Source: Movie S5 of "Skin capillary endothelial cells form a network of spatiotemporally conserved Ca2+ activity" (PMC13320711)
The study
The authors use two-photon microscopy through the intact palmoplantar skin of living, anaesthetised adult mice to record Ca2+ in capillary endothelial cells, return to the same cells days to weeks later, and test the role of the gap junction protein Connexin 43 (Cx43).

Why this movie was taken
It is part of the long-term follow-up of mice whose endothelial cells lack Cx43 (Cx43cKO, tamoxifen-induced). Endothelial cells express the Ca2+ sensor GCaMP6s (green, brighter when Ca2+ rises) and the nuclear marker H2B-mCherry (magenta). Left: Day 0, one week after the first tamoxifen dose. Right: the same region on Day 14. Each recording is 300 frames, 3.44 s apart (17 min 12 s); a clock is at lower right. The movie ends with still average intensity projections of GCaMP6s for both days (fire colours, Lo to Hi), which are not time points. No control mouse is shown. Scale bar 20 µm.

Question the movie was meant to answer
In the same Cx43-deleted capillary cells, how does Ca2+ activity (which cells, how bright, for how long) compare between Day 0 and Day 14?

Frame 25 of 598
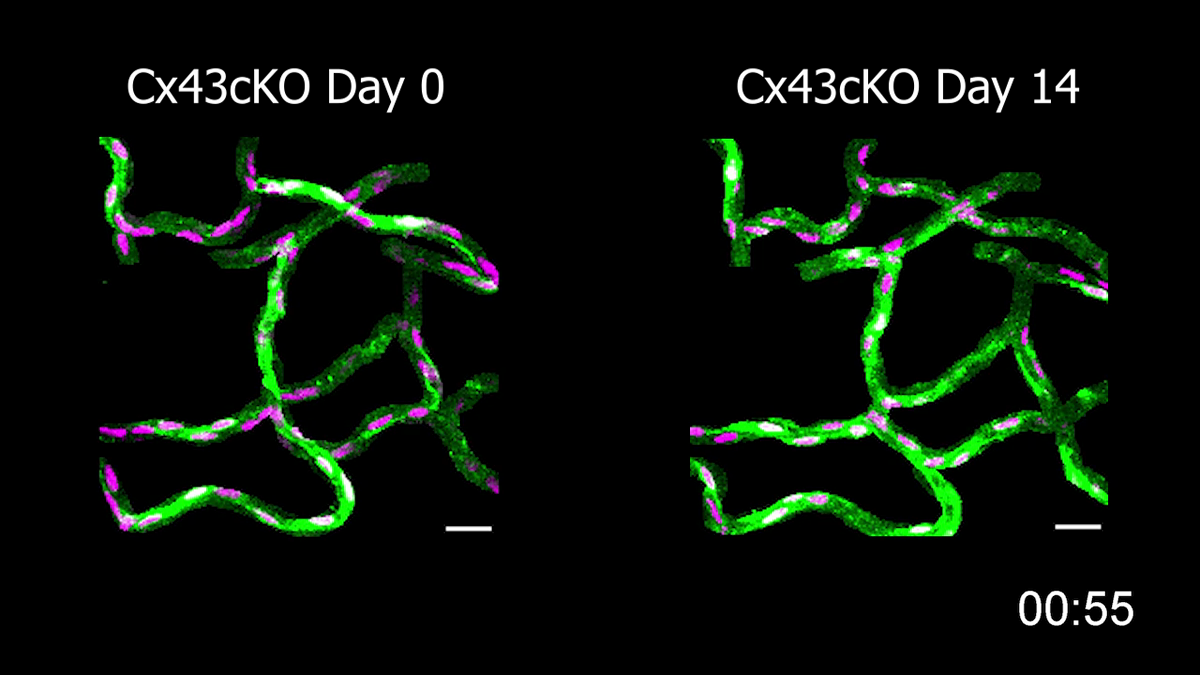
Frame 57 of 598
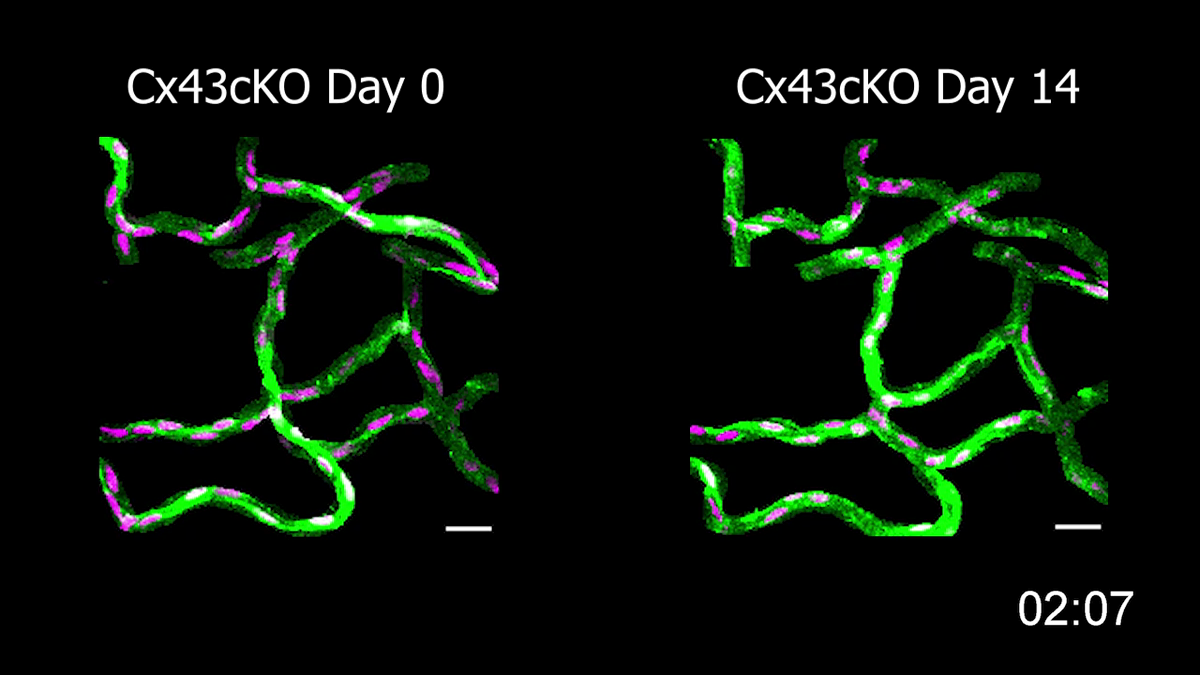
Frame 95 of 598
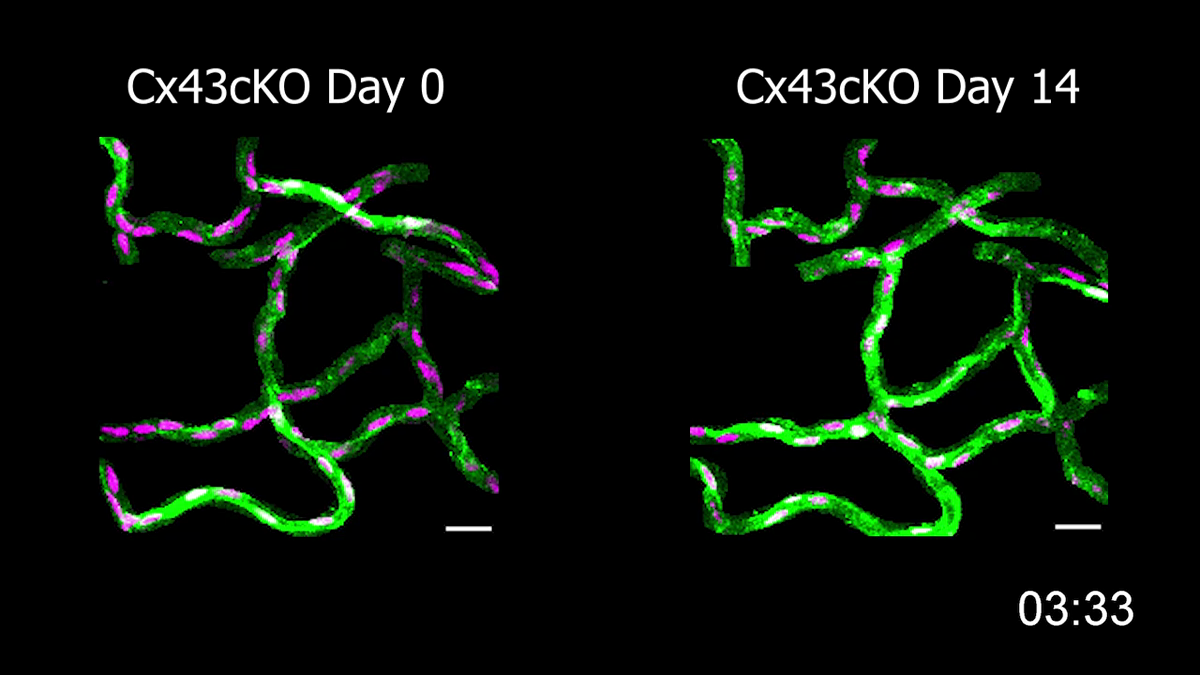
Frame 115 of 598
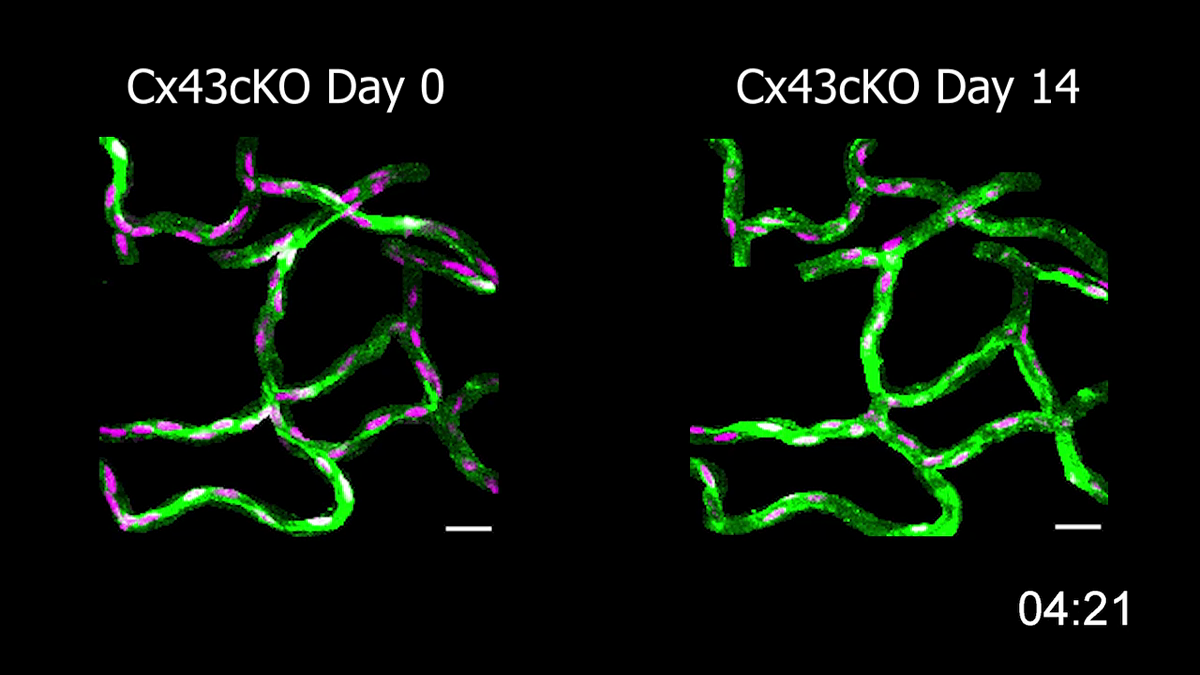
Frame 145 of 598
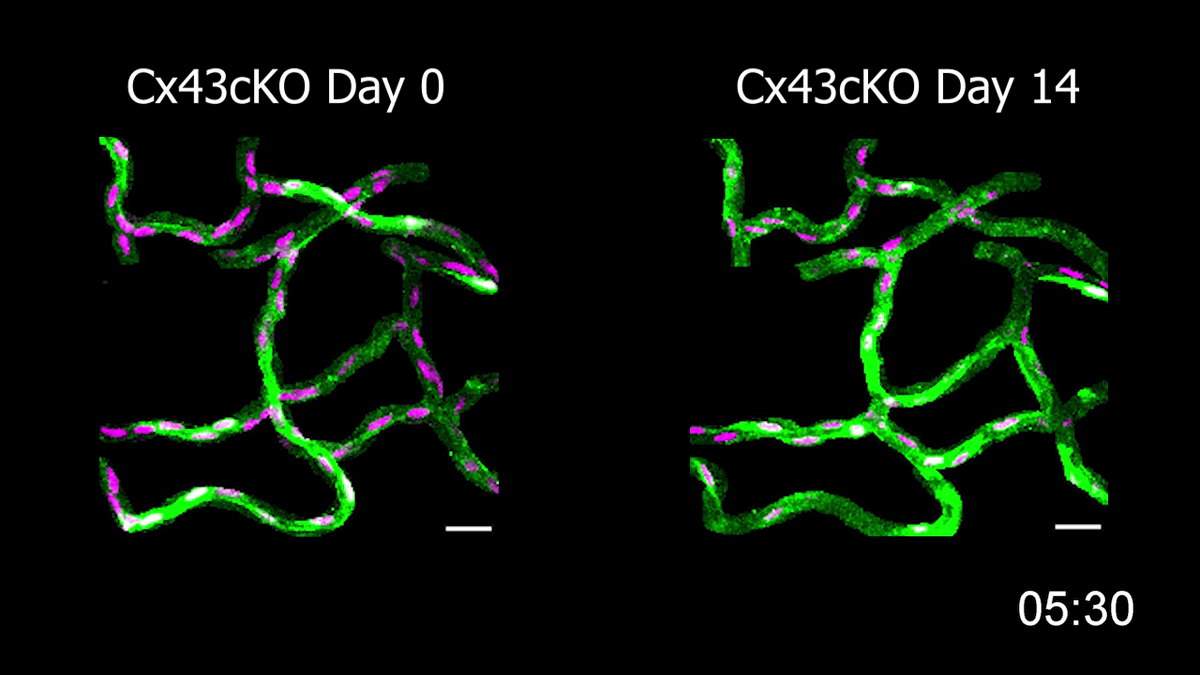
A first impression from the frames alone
The same separated sites repeatedly switch on together on Day 0. Between 04:11 and 04:21 (frames 111 to 115) GCaMP6s rises within about 10 s at the crossing vessel, the base of the oblique branch, the left branch and one edge of the lower right-hand vertical segment. The middle of the oblique branch, which connects the central and right-hand sites, stays dim. Partly overlapping sets are active at 00:55, 12:26-12:57 and about 15:12. The right-hand edge also fires without the central capillary (07:13, 09:58), so the coupling is loose. Recurrence at sites that are not adjacent is hard to explain by cell-to-cell spread. It could reflect a shared input, such as a flow change or a nearby arteriole, nerve or pericyte. This may be functional co-activation that survives Cx43 deletion. Chance overlap among many active cells is the main alternative.

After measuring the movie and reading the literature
Separated capillary flashes coincide about as by chance
In one skin capillary region lacking connexin 43, calcium flashes at separated spots sometimes coincide, but no more often than expected when cells flash independently, whereas close neighbours do flash together.

The first reader saw separated spots in Cx43-deleted capillaries light up together repeatedly on Day 0, and suggested a shared input. The test that this needs, comparison with time-shifted traces, came out against it. The second test, simultaneous flow or nerve recording, cannot be run on this movie, so every proposed cause remains untested.

What is seen is real. Around 04:11-04:21 GCaMP6s about doubles at five named sites, while the nuclear marker there changes by 15-28%; a small focus contribution is possible but cannot make the rises. The timing is looser than described: the top branch is up before the window, upper central follows at frame 117, and the upper-right part of the crossing vessel stays dim.

I removed duplicate frames, drew one region per nucleus (67) and counted onset coincidences. Pairs within about 26 µm coincide four times more than chance (23 against 5.4), so the method sees coupling. The 1,767 pairs at least 60 µm apart do not: 63 against 58.8. Some settings come close (p=0.04-0.05 at two thresholds), others do not (0.10-0.32). Distant trace correlation is at chance with or without removal of shared nuclear-marker change. Four or more of six named sites switch on together in 2 windows, against 2.3 expected. The one persistent hint is a correlation near 0.2 between the central capillary and the right edge in both halves, which does not survive correction for the many pairs. Power is good for events shared by 13 cells (12/12 runs) and poor for six (7/12).

In nine panels of four other movies, distant onset excess appears raw in two and in none after brightness correction. However, very weak distant trace correlation (mean r at most 0.013) exceeds shifted traces in six of nine, four of nine after removing shared nuclear-marker change. Whether that is imaging or biology is unresolved; it is absent from the field in question, so my negative claim covers this Day 0 field only.

The paper reports neighbour clusters but builds them from adjacent squares (Figs 1D-E, S1B, S3B), so distant timing is not tested. It finds no link between Ca2+ events and flow in control mice (Fig. 4B-C). The nearest other work, in isolated arteries and veins, finds neighbour-restricted coupling.

I conclude that recurrent distant co-activation here is best read as chance overlap among frequently active cells, picked from selected stills; about 80% likely.

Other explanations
1. Shared input to a few separated cells, about 10%. For: upper-central sharp onsets 25, 117, 399 lie next to right-edge onsets 25, 115, 402 (3 of 4). Against: with uniform detection 8 of 13 coincide vs 6.05 expected (p=0.21), and the largest far r in the field (0.487) is below the median maximum of shifted traces (0.496). Flow not recorded; the paper finds no link of Ca2+ events with flow in control mice only (Fig. 4B,C).
2. Frame-wide brightness or focus change, about 5% as main cause, a likely small contributor: mCherry at the sites drifts up 15-28%; S4 control has one frame with 10 onsets and a 16% median green rise. Regressing mCherry out of Day 0 changes nothing.
3. Tissue motion, about 2%: drift <=1.5 px; mCherry change far smaller than green.
4. Cell-to-cell spread between far sites, about 3%: no consistent lag; oblique middle does not follow upper central (r 0.06). At 3.44 s per frame a fast spread would not be resolved.

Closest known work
Nearest: PMC13320711 (source; opened): same movie; reports clusters of adjacent co-active cells, in line with my near-pair result; does not test distant pairs.
PMC12621180 (opened, passages): ex vivo arteries and veins, event-time permutation; activation of one cell raises the likelihood in neighbours. Same: local coupling against randomised times. Differs: agonist-evoked, large vessels.
PMC4836367 (opened, passages): intact artery; spontaneous events stay in single cells, and cells decouple after the initial agonist wave. Same: no field-wide synchrony. Differs: artery, acetylcholine.
PMC7935492 (abstract only): short-range Ca2+ signals in brain capillaries.
Left as new: only a negative test of distant timing in one field. Four searches found no test of distant spontaneous synchrony in capillaries.

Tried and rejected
Motion as the cause; sharp-onset coincidence of upper central with right edge (3 of 4, not significant under uniform detection); lag analysis; group-preserving null for field-wide events. My first sm03 test kept 14 near-duplicate frames (p=0.003) and was replaced by 299 frames (p=0.056). Trace correlations after subtracting the log median are discarded: the subtraction itself gives steady cells a common signal; I used mCherry regression instead. The same subtraction also removes real events, so the corrected onset counts are supporting evidence only. My earlier statements that mCherry changes by 10% or less and that close synchrony holds in all nine panels were too strong: it is 15-28%, and 6 of 9 for onsets. Day 14 cannot test the same sites well: much of the central capillary is steadily bright and red falls by about half; its far onsets are at chance (47 vs 45.9), though pairs with r>0.2 exceed the null (p=0.003) and this vanishes among its 27 dynamic cells.

